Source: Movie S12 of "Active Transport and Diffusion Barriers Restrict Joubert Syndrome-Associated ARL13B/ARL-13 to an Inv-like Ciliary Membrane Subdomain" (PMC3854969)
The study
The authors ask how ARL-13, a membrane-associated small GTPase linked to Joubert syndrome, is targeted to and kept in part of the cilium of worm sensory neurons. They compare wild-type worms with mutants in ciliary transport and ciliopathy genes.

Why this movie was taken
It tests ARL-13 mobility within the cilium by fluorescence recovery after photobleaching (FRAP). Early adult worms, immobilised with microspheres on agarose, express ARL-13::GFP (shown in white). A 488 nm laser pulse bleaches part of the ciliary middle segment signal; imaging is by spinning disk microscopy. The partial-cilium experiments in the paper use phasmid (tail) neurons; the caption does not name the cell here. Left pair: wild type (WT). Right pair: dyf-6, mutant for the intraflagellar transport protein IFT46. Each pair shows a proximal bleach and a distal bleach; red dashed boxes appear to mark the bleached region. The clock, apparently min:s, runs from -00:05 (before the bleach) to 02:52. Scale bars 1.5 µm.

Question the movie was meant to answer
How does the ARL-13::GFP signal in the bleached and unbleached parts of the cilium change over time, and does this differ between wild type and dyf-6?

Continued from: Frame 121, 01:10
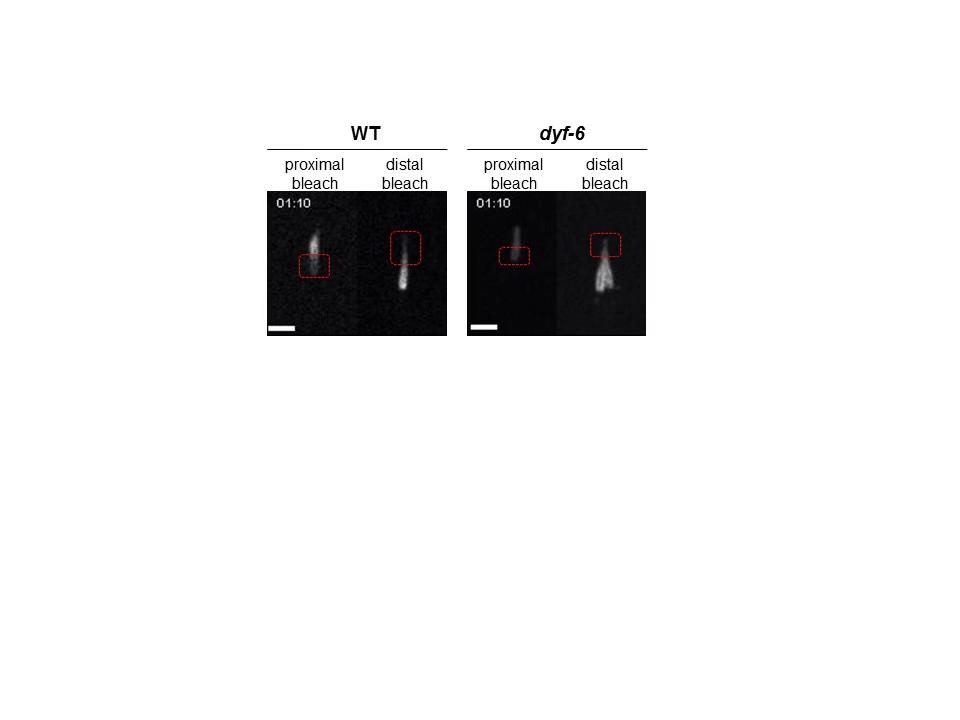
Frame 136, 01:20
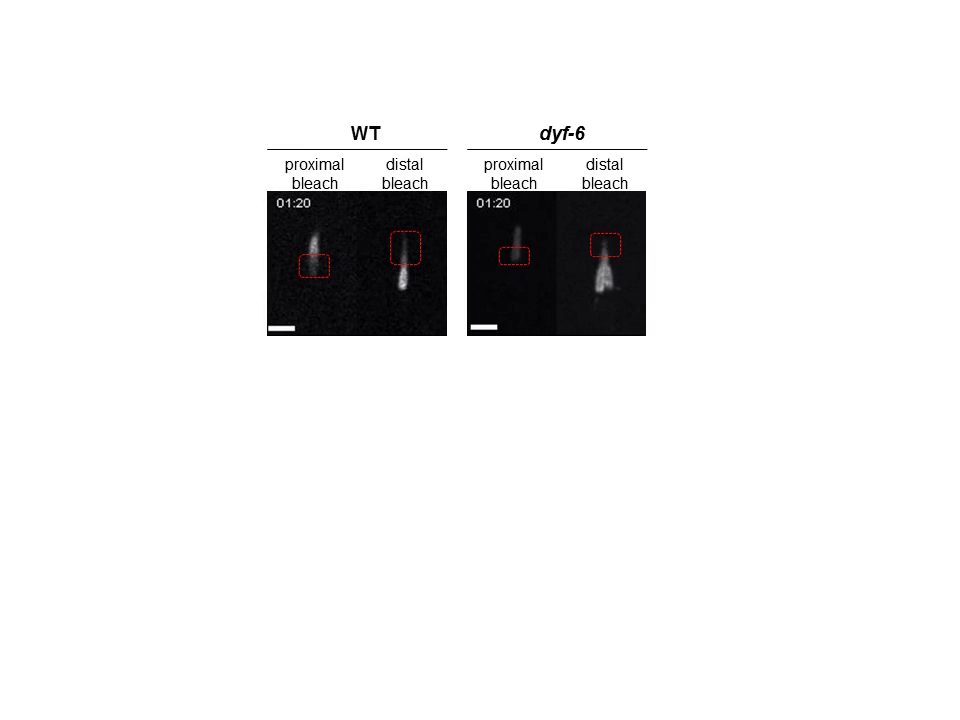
ARL-13 holds its graded distribution over these 10 s, with little net change; only the spared tip of proximally bleached wild type dims a little more. Even at 0.01 µm²/s the front should gain only some 0.08 µm, so continued slow diffusion would be hard to see. The faint wild-type tail still thins out toward the ciliary tip, and no moving cluster crosses the dark stretch.

Two bleached stretches of about 1.3 µm, wild-type proximal and dyf-6 distal, allow a fairer comparison than the others. Judged against each cilium's own pre-bleach pattern, the bleached part has reached about 64% of the spared level in the mutant but only about 38% in wild type. The mutant cilium is not shorter, so distance does not explain its lead. This suggests that ARL-13 moves faster along the membrane without IFT46, perhaps because it no longer binds IFT complexes or because the mutant axoneme holds it less. Opposite bleach directions and the mutant's two overlapping cilia limit the match, and one cilium of each kind cannot settle it.

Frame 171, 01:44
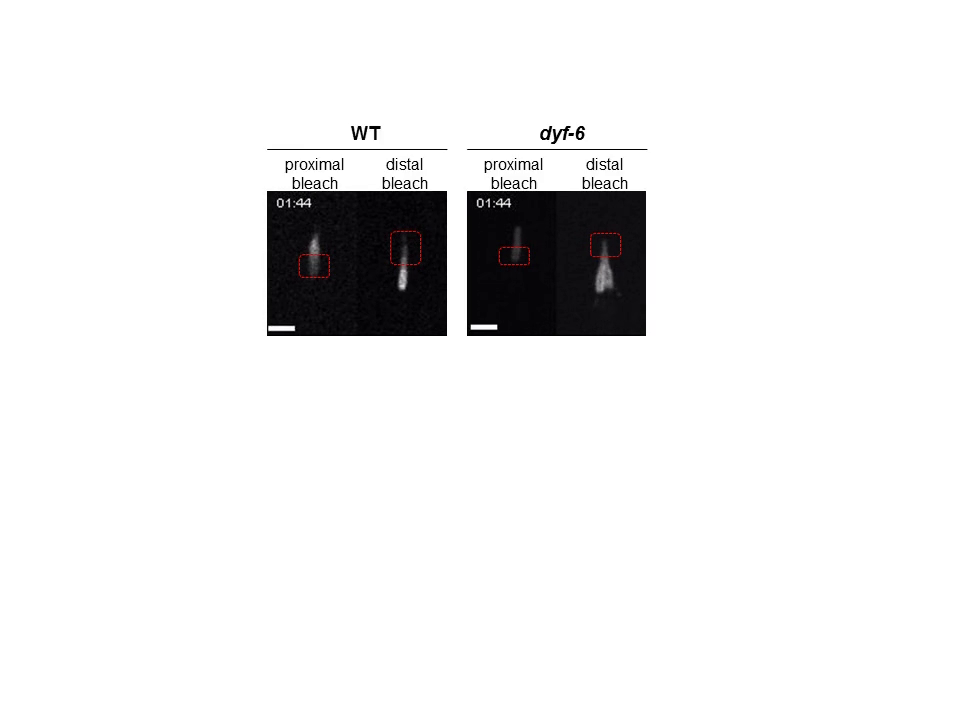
ARL-13 evens out further in the proximally bleached wild-type cilium, though its exchange is still partial. Across these 24 s the spared tip loses nearly a fifth of its signal while the base gains slightly, so the tip's lead falls from about 2.7-fold to 1.8-fold and the bleach boundary becomes a shallow slope. Imaging bleach alone would dim both ends in proportion instead of narrowing the difference. The outermost tip fades most, so part of the loss may be that end leaving focus.

In distally bleached wild type, faint signal reaches somewhat further tipward, yet the base remains much brighter, and this bleached stretch is the longest, so its lag fits slow diffusion.

The dyf-6 cilia change less because they are already nearer their original patterns: one stays dim, with its base slightly brighter than its tip, and the other keeps its taper at about 70% of the spared level. Neither brightens from its base, so resupply from the dendrite still looks minor.

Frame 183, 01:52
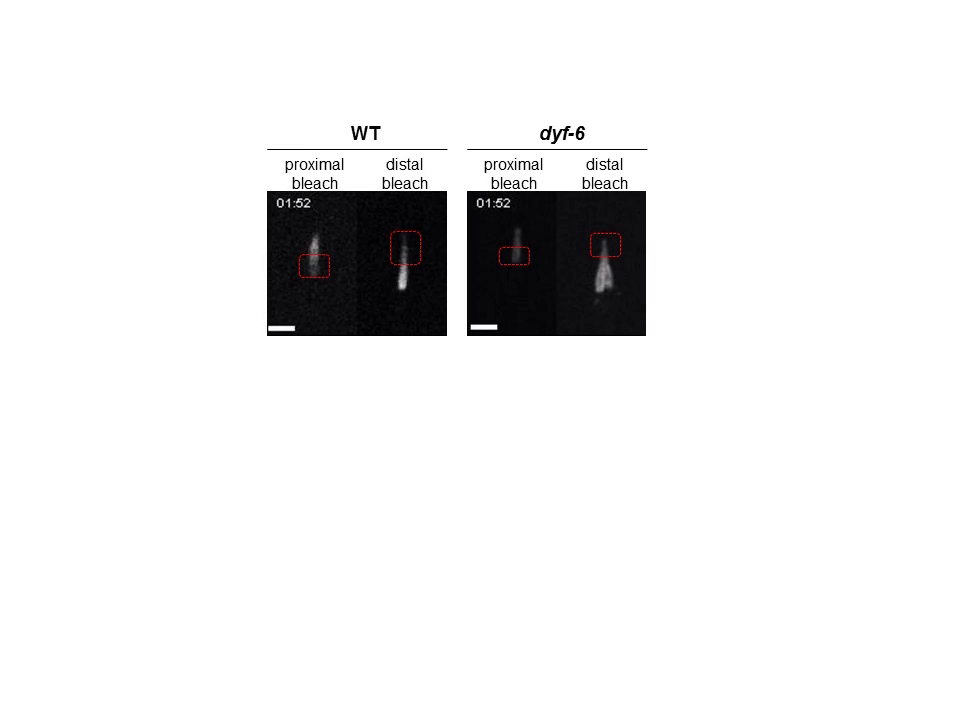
ARL-13 shows no net redistribution beyond flicker over these eight seconds, in which the front should gain at most about 0.06 µm. In distally bleached wild type, a faint, uneven tail now occupies much of the box and thins toward the tip, while the spared base stays far brighter, about fivefold over the middle of the box and nearly twentyfold over its far end. The uneven patches do not advance steadily, so they are no evidence of IFT-carried ARL-13.

In proximally bleached wild type, the spared tip is still almost twice as bright as the base.

The proximally bleached dyf-6 cilium slips about 0.1 µm toward its base, which makes its tip look suddenly dimmer and its base brighter; this is movement of the cilium, not a burst of ARL-13 exchange. The other mutant profile still tapers tipward from its two-lobed base. Slow mixing and a residual immobile fraction would look alike over so short a time.

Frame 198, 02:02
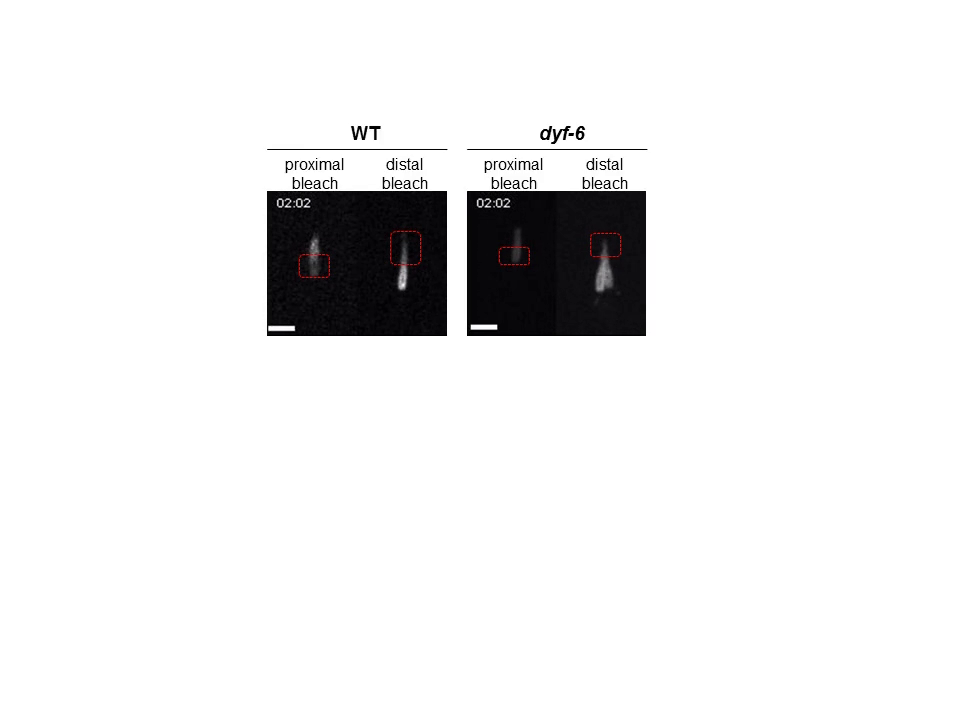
ARL-13 shows little net redistribution over these ten seconds, except that the spared tip of proximally bleached wild type dims slightly more. In distally bleached wild type, the tail still tapers tipward from the bright base without a travelling particle. The pool keeps its sharp proximal edge after two minutes of spreading along the cilium, strengthening the case for retention at the base.

That persistent gradient also tests wild-type mobility. In a closed cilium about 3 µm long, free diffusion at 0.01 µm²/s should by now leave the base only about two- to threefold brighter than the tip. The contrast is far steeper, so wild-type ARL-13 moves more slowly, at roughly 0.002-0.005 µm²/s, or some of it is held in place; unknown display scaling prevents a firm choice. For comparison, single molecules of the channel OCR-2 diffuse along phasmid cilia at about 0.03 µm²/s (PMC9300729).

Both dyf-6 profiles persist, nearer to their original patterns than either wild-type cilium; the lobes of the distally bleached mutant look less distinct, probably through focus.

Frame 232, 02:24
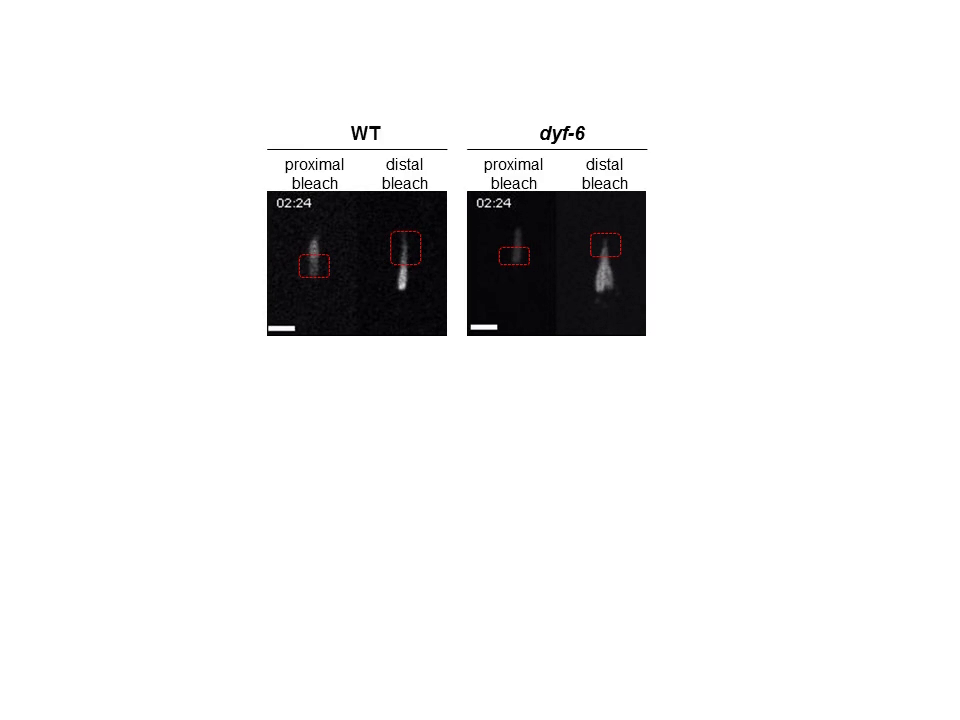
ARL-13 is still levelling out slowly in the proximally bleached wild-type cilium. Over these 22 s the spared tip loses more of its lead, from about 1.55-fold to 1.3-fold, while the once-bleached base holds its signal, so the two halves now look closer to even. Imaging bleach alone should dim both halves in proportion, so baseward exchange probably contributes, perhaps with imaging bleach or focus masking some of the gain at the base.

In distally bleached wild type, the thin tail persists almost to the far end of the box and brightens slightly, yet the base stays much brighter. This fits slow mixing or a partly held pool. This cilium has not dimmed overall since the bleach, so imaging bleach alone is a poor general explanation for the loss in the proximally bleached one.

Neither dyf-6 profile changes much; in the proximally bleached one the base is now clearly brighter than the tip, much as before the bleach. The two lobes of the other are somewhat more distinct again. ARL-13 does not visibly surge from the dendrite in either genotype.

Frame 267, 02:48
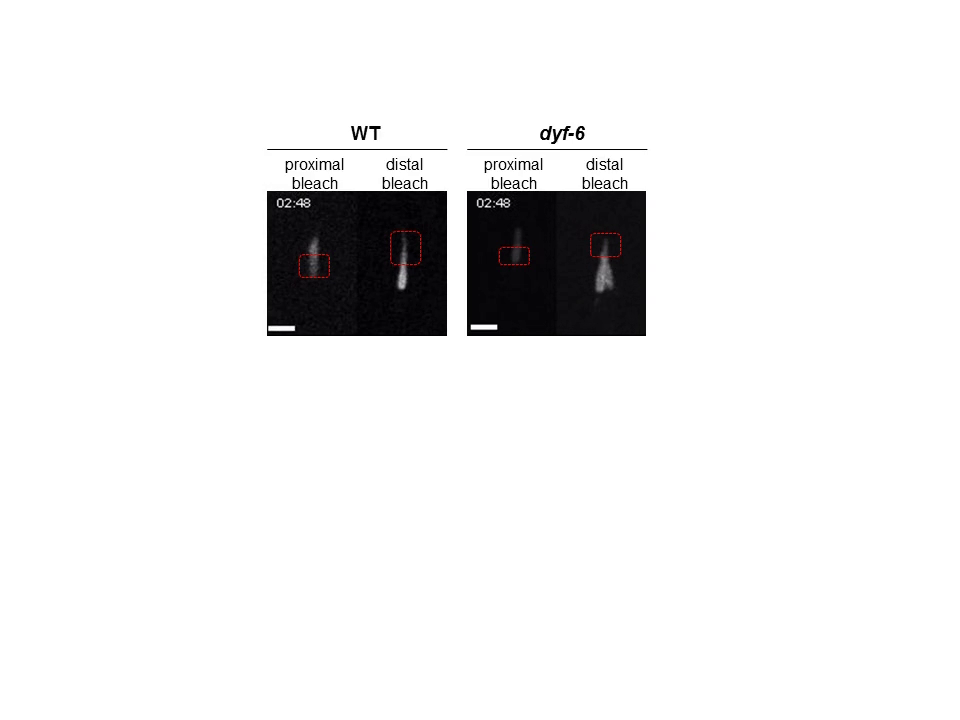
ARL-13 ends the observed period partly remixed in the wild-type cilia and close to its original pattern in dyf-6. Over these 24 s the spared tip of proximally bleached wild type dims a little more and is now only about 10% brighter than the base. In distally bleached wild type, the thin tail gains slightly through most of the box, but the base is still about twice as bright as the nearest part of the tail and roughly ten times the far end, and it still stops sharply. Slow mixing and a partly held pool remain indistinguishable.

The proximally bleached dyf-6 tip also fades, leaving its base about twice as bright, slightly beyond the original proportion. Since the whole rod is dimmer, loss or focus must add to mixing here. The other mutant still tapers tipward from its two-lobed base, its bleached part near 79% of the spared level.

After nearly three minutes, neither genotype shows obvious refilling from the dendrite. Together this suggests that ARL-13 moves laterally within the ciliary membrane without needing IFT46, and somewhat faster in these mutant cilia, while exchange across the base is much slower. Confirming the rate difference would require bleach-corrected recovery curves from many cilia.

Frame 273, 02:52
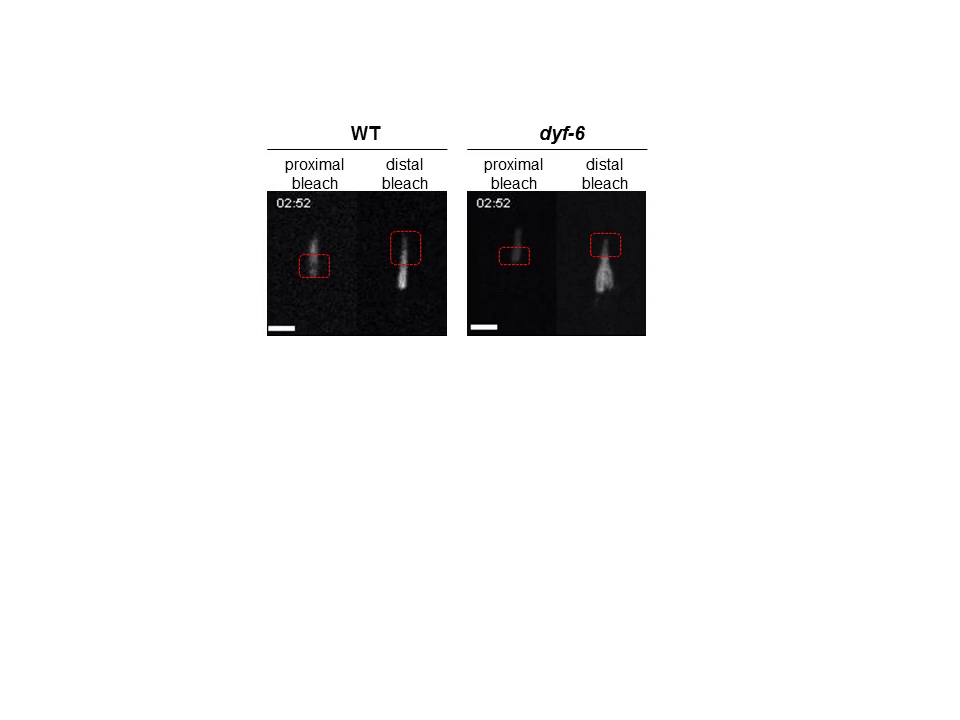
ARL-13 shows no net redistribution over these last four seconds; even at 0.01 µm²/s the front should gain only about 0.02-0.03 µm. In distally bleached wild type, the thin tail still tapers tipward from a much brighter, sharply ending base, and the proximally bleached cilium has its tip slightly above its base. In dyf-6, one rod keeps its brighter base and the other its taper, and no moving ARL-13 particle or influx from the dendrite appears.

The spared dyf-6 base again shows two arms meeting distally, and the wild-type base looks faintly split. A middle segment is only about 0.3 µm wide, near the resolution limit, so such splits probably mean paired neighbouring cilia, as in a phasmid channel holding PHA and PHB, though the wild-type split could be noise. If so, some profiles sum two cilia, which makes any diffusion estimate rougher. The main conclusion stands: ARL-13 mixes slowly within cilia and does not need IFT46 to do so; in these examples the mutant cilia remix faster, not slower.

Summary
ARL-13, a membrane-anchored small GTPase, occupies a bounded stretch of the ciliary membrane. Before the bleach (-00:05 to -00:02) it fills wild-type rods that end sharply at the base; in *dyf-6* it also lies in faint strands below one cilium, probably periciliary membrane. The pulse at 00:00 darkens one end of each pool, and stray light dims the spared parts, most in *dyf-6*. By 00:10-00:20 ARL-13 spreads from the spared part into the bleached part, both tipward and baseward, in both genotypes but further in *dyf-6*. By 00:50 the bleached parts reach about 57-64% of the spared level in *dyf-6* (each scaled to its pre-bleach pattern) and 19-25% in wild type. Proximally bleached wild type comes close to even by 02:24-02:52, largely because its tip dims; the distally bleached cilium gains only a graded tail beside a bright base. The *dyf-6* cilia end near their original patterns, one dim with a brighter base, the other tapering tipward. That second cilium slides about 0.4 µm toward the dendrite at about 00:43-01:10, which is movement of the tissue. No moving particle or surge from the dendrite appears. The simplest reading is slow lateral diffusion in the membrane, roughly 0.002-0.005 µm²/s in wild type and near 0.01 in *dyf-6*, with exchange across the base slower still. IFT is not needed for this mixing.

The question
Bleached parts regain signal gradually, strongest beside the spared pool, in both genotypes (00:00 against 00:20 and 01:08). Matching loss from the spared part is clearest early in proximally bleached *dyf-6*, where the tip falls from about 51% to 31% of its original signal by 00:38 while the base fills and the total drops only about 12%. In proximally bleached wild type the loss is slower and exceeds the gain. The genotypes differ in rate: with similar 1.3 µm bleaches, the bleached part at 01:20 stands at about 64% of the spared level in *dyf-6* and 38% in wild type. So IFT46 is not required for local mobility, and its loss may even ease it. Other work found ARL-13 mobility within IFT mutant cilia unaffected (PMC3555713), so this may be variation between cilia. One cilium per condition, stray bleaching, overlapping cilia, opposite bleach directions and unknown display scaling keep the rate difference provisional. Bleach-corrected recovery curves from many cilia are needed.

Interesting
1. Both *dyf-6* cilia remix two to four times faster than wild type, even after allowing for length and the pre-bleach pattern. Human Arl13b complexes include IFT-B proteins (PMC3555713), so binding to IFT might slow ARL-13; an altered mutant axoneme or membrane is an alternative. Moderate confidence in the difference between these cilia, low in its cause. Test: equal bleaches in many cilia of several IFT-B mutants, and in an ARL-13 unable to bind IFT-B.

2. The spared wild-type base keeps a sharp proximal edge through 02:52 while ARL-13 spreads tipward. In a companion movie of whole-cilium bleaching, *dyf-6* cilia stay nearly dark for three minutes although ARL-13 sits just below the base, which also points to a barrier there. The transition zone, or binding within the middle segment, may restrict exchange. Fairly sure of retention, unsure of cause. Test: bleach whole cilia, or the dendrite repeatedly, in wild type and transition-zone mutants.

3. Total signal falls by about 40% after both proximal bleaches but does not fall after either distal bleach (wild type even rises by about 17%). Imaging bleach alone should affect all four alike if exposures matched. Leakage, focus, unequal exposure or slow supply through the base could contribute. Low confidence. Test: unbleached neighbours imaged with identical settings.

4. Faint ARL-13 strands below one *dyf-6* cilium vanish at the bleach and barely return. They are probably ARL-13 on periciliary membrane, which accumulates in IFT-B mutants (PMC3555713) and also refills very little in the companion periciliary bleach of *dyf-6*. Moderate confidence. Test: co-label the transition zone and a single neuron, then bleach only the strands.

